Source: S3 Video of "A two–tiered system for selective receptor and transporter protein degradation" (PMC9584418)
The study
The authors use live budding yeast (Saccharomyces cerevisiae) to ask what happens to surface transporter and receptor proteins when genes of the ESCRT machinery, which normally sorts them at endosomes for degradation, are deleted.

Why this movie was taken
It follows a methionine transporter, Mup1, in a live vps27Δ cell (lacking a component of ESCRT-0) after heat stress (42°C, given as 30 min in the methods; 15 min in a figure legend), used to cause protein misfolding. Mup1 carries GFP; the dye FM4-64 labels vacuole membranes. Imaging is HILO fluorescence microscopy of one optical section about 1 µm into the sample, at 30°C. Three panels lie side by side: two inverted greyscale images (dark = bright signal), presumably the separate GFP and FM4-64 channels (unlabelled, so which is which is unsure), and a colour merge, presumably GFP green and FM4-64 red. 64 frames; frame interval and scale are not stated, and no clock or scale bar is evident.

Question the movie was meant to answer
Where is Mup1-GFP relative to the vacuole membranes after heat stress, and how do the two signals change over time?

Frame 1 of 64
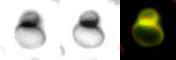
Two membrane-bound compartments, most likely docked vacuoles, press against each other in this vps27Δ cell, and Mup1-GFP is concentrated where they meet. Mup1 imports methionine at the plasma membrane. In wild-type yeast, damaged or unneeded Mup1 is ubiquitinated and endocytosed, then ESCRTs sort it into vesicles inside endosomes, which fuse with the vacuole so its hydrolases can degrade the protein. Vps27, in ESCRT-0, captures ubiquitinated cargo at the start of that sorting; without it, cargo should stay on endosomal membrane and can reach the vacuole's limiting membrane. The movie asks whether heat-stressed Mup1 can still be cleared from there.

Mup1 and FM4-64 already overlap: both outline the larger and smaller compartments, and both are strongest in a thick band at the contact, while the larger lumen is comparatively pale. Two apposed membranes would brighten a contact, but the band's thickness suggests additional folded or clustered membrane. In other work, fusion around the rim of docked vacuoles releases the boundary membrane into the lumen as a fragment for degradation, so this could be a site poised for that. A class E compartment, the aberrant endosome typical of vps27Δ cells, is an alternative; one frame cannot decide, and no fusion is visible yet.

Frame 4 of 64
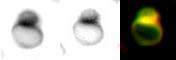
The two compartments stay docked without fusing, and the membrane rich in Mup1 and FM4-64 stays at their contact. The boundary still spans the full width between them, the outlines keep their size, and no fragment has entered the larger lumen, so any clearance step has yet to begin.

The contact membrane itself seems mobile. In the presumed FM4-64 channel the band narrows, then looks ragged and splayed at one end, while Mup1 stays concentrated there. Folded or clustered membrane shifting within the smaller compartment would fit better than two flat, static bilayers, but the splaying is seen only once and could be motion during exposure. The changing balance of the two labels along the edge may likewise reflect channel misalignment, so I would not read it as sorting.

The larger lumen holds a faint haze in the presumed GFP channel but little FM4-64. This could be protease-resistant GFP left from earlier Mup1 degradation, or out-of-focus signal.

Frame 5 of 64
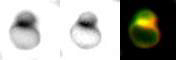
The two compartments remain docked and unfused, and the Mup1- and FM4-64-rich membrane is still held at their contact. The pair shifts slightly as a unit, which suggests firm tethering, though drift of the whole cell would look the same. The boundary remains continuous and no fragment has entered the larger lumen, so Mup1 is not visibly being cleared yet.

The ragged, splayed end of the FM4-64 band has drawn back into a compact one. Loose membrane folds or small clustered compartments could rearrange this way, but so could blur in a single exposure, so my earlier suggestion of mobile contact membrane remains tentative. Mup1 signal over the smaller compartment looks somewhat paler away from the contact; a small change in focus could explain this without Mup1 moving into the band. FM4-64 again dominates along one side and Mup1 along the other, as expected if the channels are offset rather than the two labels being sorted apart.

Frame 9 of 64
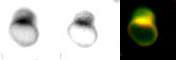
The two compartments stay docked without fusing, and Mup1 stays concentrated in the thick membrane between them. The boundary is unbroken, both compartments keep roughly their size, and no Mup1- or FM4-64-bearing fragment enters the larger lumen. Tethering therefore holds without visible progress towards clearance. Mup1 also extends from the contact along one flank of the smaller compartment, so this cargo-rich membrane is probably continuous with, or packed against, that compartment's surface.

The two labels coincide almost completely in the band for part of this interval, then FM4-64 again fringes its edge facing the larger vacuole. A fringe that changes like this fits movement between the two exposures better than the fixed channel offset I suggested, and still gives no evidence of sorting. FM4-64 raggedness returns and also affects the rest of the smaller compartment, so grain in the dye image now seems likelier than remodelling of the contact membrane.

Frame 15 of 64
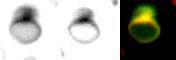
The two compartments remain docked and unfused, but the pair is changing shape. The larger vacuole becomes gradually wider along the contact, by about a tenth, while its depth hardly changes and an unbroken boundary still closes it off from its partner. Vacuole membrane is flexible, so this could be reshaping under tension or pressure from its neighbour, but a slow tilt of the pair through the single optical section would look similar.

The Mup1- and FM4-64-rich membrane keeps its flat, lens-like form until late, then within about two frames peaks centrally, extends into the smaller compartment and tapers towards the contact's edges. Both labels share this form, so it is probably folded or clustered membrane shifting together, though one more frame could show it to be blur. No fragment enters the larger lumen.

The fringes where one label leads keep changing side and size as the pair moves, which still fits movement between the two exposures rather than the labels separating.

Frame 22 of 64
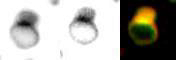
The two compartments are still docked and unfused, and the reshaping noted earlier has reversed. The larger vacuole gradually becomes narrower and rounder as its partner leans to one side, and the dense contact membrane is more compact by the end. An easily deformed pair rocking through the optical section would do this. Some loss of docked area is possible, but a tilted view would also shorten the contact.

Mup1 and FM4-64 stay together in that membrane, the boundary remains closed, and no fragment enters the larger lumen, so Mup1 held here is still not visibly being cleared. The lumenal GFP haze persists without clear gain.

The central peak I read as shifting membrane was gone one frame later, so it was probably blur. The FM4-64 raggedness now appears as regular striping across the smaller compartment, an imaging artefact rather than membrane folds. FM4-64 looks relatively stronger there late on, but the blocky colour shifts make sorting an unsafe conclusion.

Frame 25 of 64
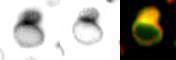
The two compartments stay docked and unfused, and Mup1 and FM4-64 remain concentrated in the membrane between them. The pair leans further and the larger vacuole widens again by about a tenth without losing depth, so the narrowing I described last time was temporary. This back-and-forth suits a flexible, tethered pair rocking through the optical section better than steady remodelling towards fusion.

In the last frame, Mup1-GFP looks stronger over the smaller compartment, while FM4-64 there does not rise with it and stays mostly in the contact band. New Mup1 delivery or spread along that membrane is possible, but the GFP haze in the larger lumen also deepens over the last two frames. A shift in focus or signal level is therefore more likely, and the lumenal rise is not evidence of degradation. No fragment enters the lumen, and the boundary remains closed. The relative FM4-64 strength I noted over the smaller compartment has not held up.

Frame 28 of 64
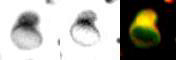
The two compartments remain docked, but the Mup1- and FM4-64-rich membrane between them looks looser by the end of this interval. Mup1's sharp, one-sided concentration at the contact becomes broader and more central over the last two frames, while the FM4-64 band thickens and its edge facing the larger vacuole grows diffuse. Both labels change, so clustered or folded membrane may be spreading out at the contact, or the contact may be tilting away from edge-on as the pair leans. Tilt seems likelier, because the pair is leaning and no membrane leaves the contact.

A faint FM4-64 haze now reaches just inside the larger vacuole beside the contact. This could be the boundary bowing inward, but no opening or separate fragment is visible, so I would not call it fusion. The GFP haze in the larger lumen falls and returns in the merge, which again argues against steady Mup1 degradation. Mup1 stays strong over the smaller compartment.

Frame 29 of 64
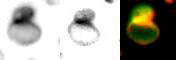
The two compartments stay docked and unfused, and the contact membrane looks compact again. Mup1 returns to a dense patch at one side of the contact, the FM4-64 band sharpens, and most of the FM4-64 haze inside the larger vacuole is gone. The loosening I described last time was therefore probably tilt or motion blur, not membrane spreading or bowing inward.

Mup1 now also forms a broad bridge from the contact across the smaller compartment to a spot on its opposite flank, leaving a paler pocket beside it. Folded or clustered membrane within or over that compartment could look like this, including a class E structure. FM4-64 does not clearly trace the same bridge, so one frame cannot settle it.

Mup1 leads on one side and FM4-64 on the other just as the pair shifts, which fits movement between exposures rather than sorting. The boundary stays closed and no fragment enters the larger lumen, so Mup1 clearance is still not visible.

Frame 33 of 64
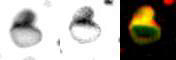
The two compartments stay docked and unfused, but the Mup1-rich membrane at their contact appears to be made of more than one piece. The single one-sided patch gives way to two dense patches side by side, which blend into one band and then look partly separate again. A flat pair of apposed bilayers should look more even, so folded membrane or several small clustered compartments, possibly class E, seem likelier. Rocking through the optical section could make such pieces merge and part without any real rearrangement.

The bridge of Mup1 I described last time persists as a broad arm from the contact along one flank of the smaller compartment, with a paler region beside it; its flank spot vanished in one frame. FM4-64 is also somewhat stronger along this flank by the end, which favours shared membrane over Mup1 alone.

The smaller compartment narrows and leans, but the boundary remains closed and no fragment enters the larger lumen, so Mup1 is still not visibly being cleared.

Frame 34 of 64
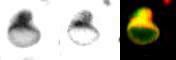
The two compartments stay docked and unfused, while the Mup1-rich membrane now looks deeper and less confined to the contact. The two dense Mup1 patches give way to a broad column rising from the middle of the contact into the smaller compartment. FM4-64 traces the column more weakly and stays densest in a compact, off-centre clump at the contact. Folded membrane or clustered class E compartments stacked against the boundary would fit, and the shared column supports membrane rather than Mup1 alone, though this single-frame shift could be rocking through the optical section.

Mup1 leads on one flank of the smaller compartment and FM4-64 on the other as the pair moves, so those edges probably reflect movement between exposures. That offset does not easily explain why their densest regions differ, but one frame is too little to claim sorting.

The smaller compartment narrows as the larger vacuole bulges slightly towards it. The boundary remains closed and no fragment enters the lumen, so clearance is still not visible.

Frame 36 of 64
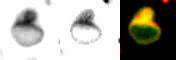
The two compartments stay docked and unfused, and Mup1 and FM4-64 are now densest in nearly the same place, at the middle of the contact. The off-centre FM4-64 clump spreads out within one frame and settles into a central band, while Mup1 gathers into a dense spot at the base of its column. The different peaks I noted last time therefore did not last, which removes that hint of sorting and suggests that both labels mark the same membrane.

Mup1 briefly fills the smaller compartment almost from flank to flank, then returns to a leaning column with a thin arm along the contact. Folded or clustered membrane, possibly class E, rocking through the optical section would explain so quick a reversal better than Mup1 arriving and leaving. The mottling in that one frame is too brief to read as vesicles.

The lumenal GFP haze dips and returns, the boundary stays closed, and no fragment enters the larger lumen, so Mup1 clearance is still not visible.

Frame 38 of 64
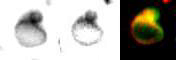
The two compartments stay docked and unfused, but the smaller one now looks less like a single simple vacuole. Mup1 first flattens into a dense lens along the contact. One frame later it outlines a rounded body with a slightly paler centre, densest at its base, with a lower shoulder along the rest of the contact. FM4-64 shows a similar rounded lobe and shoulder with a notch between them, so at least two membrane-bound pieces, perhaps a small vacuole beside clustered class E membrane, may be packed together here. The Mup1 "column" I described may therefore be partly the wall of this rounded body.

The pair shifts and leans in that same frame, and Mup1 leads on one flank while FM4-64 trails on the other, so rotation or motion blur could exaggerate the split. The ragged FM4-64 streaks reaching into the larger lumen have no matching Mup1, which fits grain in the dye image better than membrane entering. Mup1 still marks a continuous boundary, and no fragment is released.

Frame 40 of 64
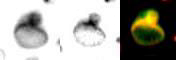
The two compartments stay docked and unfused, and the rounded body within the smaller one now looks like a real structure. It persists over three frames, and FM4-64 resolves it as a small lobe with a paler interior, sitting on a dense base at the contact. A small vacuole or enlarged endosome with extra membrane packed under it would look like this; whether that base is class E membrane remains a guess.

Mup1 shares the dense base and spreads from it as a low band along the contact. Mup1 also forms a fainter haze beside the lobe, where FM4-64 is weak. This could be out-of-focus membrane or a piece poor in dye, but the flank where Mup1 leads has switched sides, which favours movement between exposures.

The FM4-64 streaks in the larger lumen mostly clear, leaving a soft haze under the contact without a matching Mup1 structure. The boundary stays closed, so Mup1 clearance is still not visible.

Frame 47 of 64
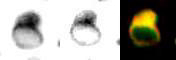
The two compartments stay docked and unfused, while the smaller side fills out into a broad mass carrying both Mup1 and FM4-64. The change builds over several frames: the FM4-64 lobe loses its paler interior, its shoulder along the contact thickens, and the notch between them closes until the dye covers most of the smaller side. Mup1 likewise spreads from the base of the lobe into a dense band along the contact and then up across that side.

The flank where Mup1 was a haze with little dye now carries FM4-64 too, so the dye-poor piece I considered is unlikely. Packed membrane, possibly class E, rolling into the optical section probably explains this better than new Mup1 delivery, because both labels rise together and the larger vacuole's profile narrows as the pair turns. Real compaction remains possible.

Leading edges of each label still swap sides between frames, so they do not show sorting. The FM4-64 haze beneath the contact clears, the boundary stays closed, and no fragment enters the larger lumen.

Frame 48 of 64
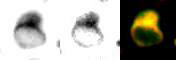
The two compartments stay docked and unfused, and the broad filling of the smaller side partly reverses within this one frame. Mup1 draws back towards a dense wedge at the contact, with a thinner band running along the boundary and a paler haze over one flank. FM4-64 also retreats from that flank and stays densest in nearly the same place as Mup1. Such a quick return suits packed membrane, possibly class E, rolling through the optical section better than lasting compaction or Mup1 delivery.

The haze with little dye is back on the flank where I had called a dye-poor piece unlikely, so that judgement was too firm. The pair shifts sideways and the FM4-64 outline turns ragged, however, so movement between exposures could still produce it.

The larger vacuole is drawn out slightly towards one side, but the boundary stays closed and no fragment enters its lumen, so Mup1 clearance is still not visible.

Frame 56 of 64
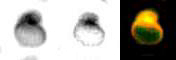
The two compartments stay docked, but their contact becomes less sharply defined as the pair straightens. The larger vacuole gradually loses its drawn-out side and rounds up, while the smaller compartment becomes more upright and dome-like. Relaxing tension or a slow turn through the optical section could both do this.

Mup1's thin, dense line along the boundary fades by the end, leaving its densest patch slightly inside the smaller compartment with an arm down one flank. FM4-64 stays densest nearby, but its edge facing the larger lumen softens. This could be early loosening of the boundary, but a tilted contact seems likelier because a similar softening reversed before. Both labels still span the contact, and no opening or released fragment is visible.

The dye-poor Mup1 flank lasts through most of the interval, with FM4-64 leading opposite, which suggests a sustained offset rather than sorting; it largely disappears at the end. The lumenal GFP haze rises unevenly over the last three frames, too briefly to indicate Mup1 degradation.

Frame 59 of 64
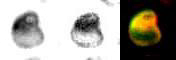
The docked pair reorganises quickly here: the Mup1-rich boundary membrane draws away from the notched flank and gathers at the flank opposite it. Within three frames its dense patch moves from the middle of the contact to that far flank, where the outlines of both compartments now run smoothly together, and Mup1 thins where the contact meets the notch. A docked boundary released at one edge and still held at the other would shift like this, so fusion may be starting at the notched flank; the pair rolling through the optical section could look similar. FM4-64 still spans the contact, and no opening or released fragment is resolved.

A small round, pale-centred body ringed by Mup1 emerges inside the smaller side and sharpens in the last frame. FM4-64 is also weaker at its centre, so it is probably a lumen bounded by membrane, either that of the smaller vacuole or of the pale-centred lobe seen earlier.

FM4-64 also hazes into the larger lumen, but the dye image is grainier than before, as a fading dye shown at higher gain would be, so the haze need not be membrane entering. Mup1 degradation is still not shown.

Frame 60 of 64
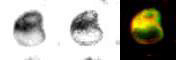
The two compartments still look docked in this frame, because dense membrane spans most of the boundary again. Mup1 extends from its dense patch at one flank back along the contact towards the middle, and FM4-64 is densest in nearly the same place. The dye haze in the larger lumen lessens. The boundary remains thinnest beside the notched flank, however, and the outline still runs smoothly across the other, so the lopsided arrangement has lasted. Fusion beginning at the notched flank therefore stays possible without being shown, and the pair rolling through the optical section would also fit.

The small pale-centred body widens within this one frame into an oval pocket, edged by Mup1 and pale in FM4-64 too. It is therefore more likely the lumen of the smaller vacuole, or of the lobe seen earlier, lying beside packed membrane than a small free vesicle. The flanks where Mup1 and FM4-64 lead have swapped, which suggests movement between exposures, not sorting. No fragment enters the larger lumen, so Mup1 clearance is still not visible.

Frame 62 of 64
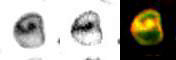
The two vacuoles now appear to be fusing, and the Mup1-rich membrane between them is swinging into what looks like a shared lumen. Over two frames, Mup1 and FM4-64 withdraw from the contact's notched flank, the notch flattens, and a gap free of dense membrane opens between the band's end and the outer wall. Mup1 at the boundary's weakest point falls to about 57% of its peak, the lowest so far. Mup1 then forms a hook anchored at the opposite flank, with a dense bulb at its free end. FM4-64 condenses into a matching band, so this is membrane rather than Mup1 alone.

Fusion opening at one edge of the docked contact would explain this: the smoothed outer wall becomes shared, and the freed boundary folds back on the edge that still holds it. In a companion recording of another vps27Δ cell, treated with cycloheximide, the Mup1-bearing boundary bends into a hook from one edge in the same way. Rolling out of the section remains possible, but explains the lost notch and free end together less well.

The membrane remains attached, so neither release nor Mup1 degradation is shown. The lumenal GFP haze looks more even across both sides, perhaps from mixing, though overall signal also shifts.

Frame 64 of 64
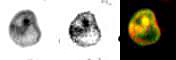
The freed boundary membrane now gathers into a compact, Mup1-rich clump inside what is probably a single fused vacuole, as expected if fusion is internalising it. Within one frame the bulb at the hook's free end moves deeper into the smaller side and becomes a dense spot, while the hook's arm fades to a diffuse patch. The spot persists in the last frame and FM4-64 marks it too, so it is membrane, probably folded or clustered.

The flank that was notched while the vacuoles were docked stays almost smooth in both frames, and the larger lumen reaches up beside the spot. A shared outer wall around a collapsing boundary would look like this, and it fits less well with a still-docked pair rolling through the section, though one optical plane cannot exclude that.

The membrane is not yet free. A grey Mup1 bridge still runs from near the spot to the anchoring flank, and in the last frame the spot lies close to the opposite wall, so the gap there is no longer clearly resolved. A class E cluster carried along with the boundary could also contribute to the spot. The movie ends with Mup1 and FM4-64 largely together in this membrane, and no free fragment and no Mup1 degradation is shown.

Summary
Vps27 normally helps ESCRTs sort ubiquitinated Mup1 into vesicles for degradation. In this vps27Δ cell, Mup1 instead lies on membranes that also carry FM4-64. From frame 1, two compartments, most likely vacuoles, sit docked, with both labels concentrated in thick membrane at their contact. Through about frame 58 the boundary stays closed while the pair leans and changes shape reversibly, probably by rocking through the optical section. Frames 34–48 show deeper, uneven membrane in the smaller side, perhaps folded or class E.

The arrangement changes late. By frame 59 Mup1 thins at the notched edge of the contact and gathers at the opposite edge. In frames 61–62 the notch flattens and the boundary becomes a hook with one free end, and by frame 64 a dense spot carrying both labels sits inside a single, smooth outline. Fusion opening at the notched edge and folding the boundary inward is the likeliest reading. In other work, vacuole fusion internalises the boundary as an intralumenal fragment for degradation without ESCRTs (PMC6299085), and a companion movie of a vps27Δ cell after cycloheximide shows a Mup1-bearing boundary bending inward from one edge in the same way. Rotation is not strictly excluded. The frame interval is unstated, so durations are unknown.

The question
The movie largely answers this. It places Mup1-GFP on FM4-64-positive membranes: weakly around the outer rims and most densely at the contact (frames 1, 22). The two labels stay largely together as that membrane deepens and shifts (frames 34, 48), and both mark the hook and the internal spot (frames 62, 64). Brief differences between them vary from frame to frame as the cell moves between exposures, so they do not show sorting.

Frames 59–64 make a move of boundary membrane into a shared lumen likely: the notch disappears for good, and the boundary opens at one edge. The final step is missing, because the membrane is still attached and no free fragment appears. The lumenal GFP haze is higher late than early relative to the rim, but it swings widely between frames while the overall signal also changes, so degradation is not shown.

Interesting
1. Mup1 is about three to four times denser at the contact than on the rim, more than two apposed membranes would give. FM4-64 is enriched at least as much for most of the movie, so extra membrane there could explain it. Enrichment is clear; selectivity for Mup1 is not shown. Test: compare Mup1/FM4-64 ratios with an evenly spread resident protein such as Vph1, with and without heat stress.

2. The smaller side holds a pale-centred lobe on dense membrane (frames 38–40), with a similar pocket at frames 59–60. It could be a small vacuole beside a class E compartment; companion movies of other vps27Δ cells also show dense membrane packed beside the docked vacuoles. Confidence is moderate that it is a real structure, low on identity. Test: endosomal markers and correlative electron tomography.

3. Docking lasts most of the movie, then rearrangement takes only a few frames, starting at one edge while the other acts as a hinge. Fusion may be delayed by a late step, then open asymmetrically. Confidence is moderate. Test: fast volumetric imaging with a lumenal content-mixing reporter, with vacuolar SNARE, HOPS or Ypt7 mutants; pep4Δ cells could help reveal whether fragments are released.

